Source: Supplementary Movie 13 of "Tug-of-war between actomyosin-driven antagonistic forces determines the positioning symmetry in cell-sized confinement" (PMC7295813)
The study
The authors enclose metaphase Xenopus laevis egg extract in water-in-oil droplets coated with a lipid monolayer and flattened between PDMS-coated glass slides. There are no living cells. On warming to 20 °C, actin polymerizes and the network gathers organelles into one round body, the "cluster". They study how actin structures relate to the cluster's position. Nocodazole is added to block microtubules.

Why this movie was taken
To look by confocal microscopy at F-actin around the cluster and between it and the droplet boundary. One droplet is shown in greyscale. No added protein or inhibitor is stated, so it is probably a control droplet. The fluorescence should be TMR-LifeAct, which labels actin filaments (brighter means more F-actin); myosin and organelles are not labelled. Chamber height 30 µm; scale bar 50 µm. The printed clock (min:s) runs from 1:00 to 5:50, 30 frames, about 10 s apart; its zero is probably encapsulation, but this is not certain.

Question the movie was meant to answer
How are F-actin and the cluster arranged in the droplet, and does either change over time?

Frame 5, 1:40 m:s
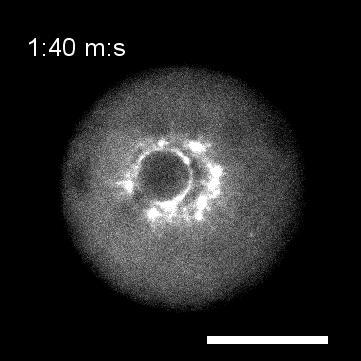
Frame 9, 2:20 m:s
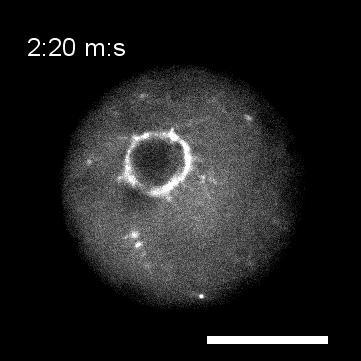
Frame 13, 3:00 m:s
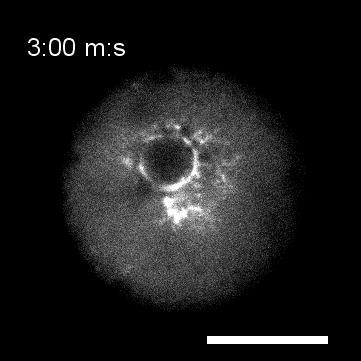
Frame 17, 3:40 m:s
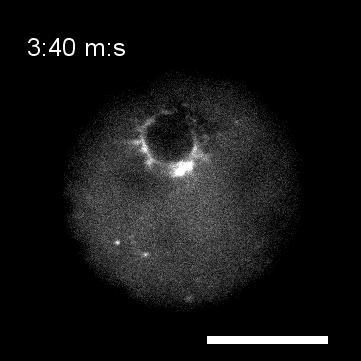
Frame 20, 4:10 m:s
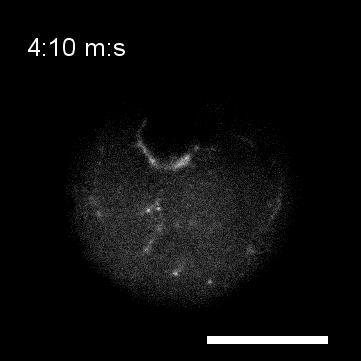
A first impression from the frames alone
Near-side F-actin first moves inward, then reverses and travels outward ahead of the cluster across a LifeAct-poor gap. Frames: at 2:40 a short F-actin arc lies outside the shell on the near-boundary side. It approaches the core until about 3:00. From 3:00 to 3:40 its ragged remnant moves roughly 7 µm back toward the boundary, while the cluster follows by about 9 µm. A few-micrometre gap, partly as dark as the core, seems to persist between arch and core. Inference: if rear material simply pushed the core, the arch should be squashed onto the core. A leading arch that keeps its distance fits better with outward pull on the arch, through out-of-plane or faint links. Alternatively, a stiff, unseen layer on the core, or carried fluid, could push the arch. The notes describe outward spurs but not this reversal, which is a useful clue about pull versus push.

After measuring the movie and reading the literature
Near-side actin arch is caught by the cluster
In one droplet of frog egg extract, the actin arch on the wall side of the organelle cluster does turn back toward the wall, but straight ahead of the cluster the gap shrinks until the two merge, so that part looks like an ordinary incoming wave being overtaken rather than a leader pulling the cluster.

What cannot be decided comes first. The force that moves the cluster was not tested: no cut, organelle label or z-stack exists for this droplet, and no other opened movie resolves the arch. All arch results come from one droplet.

A droplet of frog egg extract repeatedly forms an actomyosin ring that contracts onto its organelle cluster. The first reader noticed actin on the wall side that moves in, turns round and travels toward the wall ahead of the cluster, across a lasting dark gap, and took this as a hint of pulling.

The turn-back is real in 2 of 2 waves whose near side can be seen. In the second wave the arch moved inward 4.5 µm, then outward 5.7 µm while the core moved 8.8 µm. The lasting gap fails on that axis: arch to core edge fell from 9.4 to 1.2 µm without a break, and in kymographs fixed to the core the arch is one inward track that joins the shell. This meets the reader's own refutation test. The arch was overtaken; it did not lead.

The failure is not complete. Of thirteen near-side sectors, seven close, two stay open, two are ambiguous and two have no clear arch; two of the closing sectors show a stray far peak in the last frame. In the open sectors a ragged piece stays 5.6-7.7 µm ahead with a dark pocket behind it. Its identity is uncertain and the near side dims strongly after 3:30.

The ordinary reading is a near-side wave segment being absorbed. A later review describes rapid absorption of near-side waves in small droplets. The source reports waves and outward motion but, in the text and figures opened, not the turn-back; its movie description assigns the motion to radial bridges.

What drives the cluster stays open. Outward speed peaks within one frame of the rear actin peak in 3 of 3 cycles. In Movie 12, 6 of 6 bursts peak as the rear front comes near. But these bursts begin 12-20 s earlier, near-side actin also rises before each burst peak, and Movie 11 moves outward with no visible front. Those results favour bridges, or gel and fluid carried ahead of the wave, over contact pushing. The authors' laser cut also favours bridges. I therefore lowered the asymmetric-wave case to 24% and limit it to two droplets.

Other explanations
(1) Arch pulled outward, leading the core (first reader). For: oblique piece keeps 5.6-7.7 µm. Against: on-axis closure, 2 of 2 waves; arch lags. No arch-to-wall link is visible, but one optical section cannot exclude out-of-plane links. About 8%.
(2) Unseen bridges pull the cluster directly, arch a bystander (authors' model). For: the cluster moved back after their laser cut; outward motion starts before rear wave contact in Movie 12; near-side LifeAct rises before the burst peak in Movie 12; Movie 11 moves outward without a visible front. Against as sole driver: outward speed follows the wave cycle. About 55% as main motor; compatible with the best explanation.
(3) Asymmetric wave pushes or carries the cluster. For: displacement gradient; rear excess above near excess in all 28 frames, though near-side shading biases this; Movie 12 timing. Against: those listed under (2). Contraction added to translation gives the same gradient. About 25%; compatible with the best explanation.
(4) Pocket is a LifeAct-excluding organelle clump. Not testable without an organelle label; about 40% for the pocket.
(5) Drift, focus or shading. The fitted droplet centre moves about 1 px from f11 to f14, too little for the turn-back. About 5% for the turn-back; likely contributes to the late pocket.

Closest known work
PMC13639344 (review, opened at passages) is nearest: in smaller droplets waves from the side closer to the cluster are 'rapidly absorbed' on reaching it, while far-side waves cross the droplet. Left as new: only the lab-frame turn-back and its measured closure, in one droplet.
PMC7295813 (source, opened): same waves, cluster and outward motion; assigns outward motion to bridges formed between waves.
PMC7173961 (opened): steadily contracting networks; transient boundary attachment makes the aggregate polar, opposed by Darcy-friction centering; no periodic waves or arch.

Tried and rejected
First scale estimate (140 px per 50 µm) was wrong; replaced by 121 px. Movie 12 tracking by bright LifeAct could be biased by the wave; repeated with the bright-field cluster. The narrower rear-peak test found 5 of 6 bursts; the shell test found 6 of 6, so the count depends on the measure. Automatic outer-peak picks for rear contact in the main movie were too noisy to show whether the rear mass touches before the core moves. Movie 11 kymograph showed no front; it counts weakly because no known wave in that movie calibrates it. Movie 14 does not resolve an arch; Movie 2 was decoded at every 4th frame. Rear displacement is a thresholded mass, not a tracked object. Core fits after f22 are poorer (radius 29-31 px).

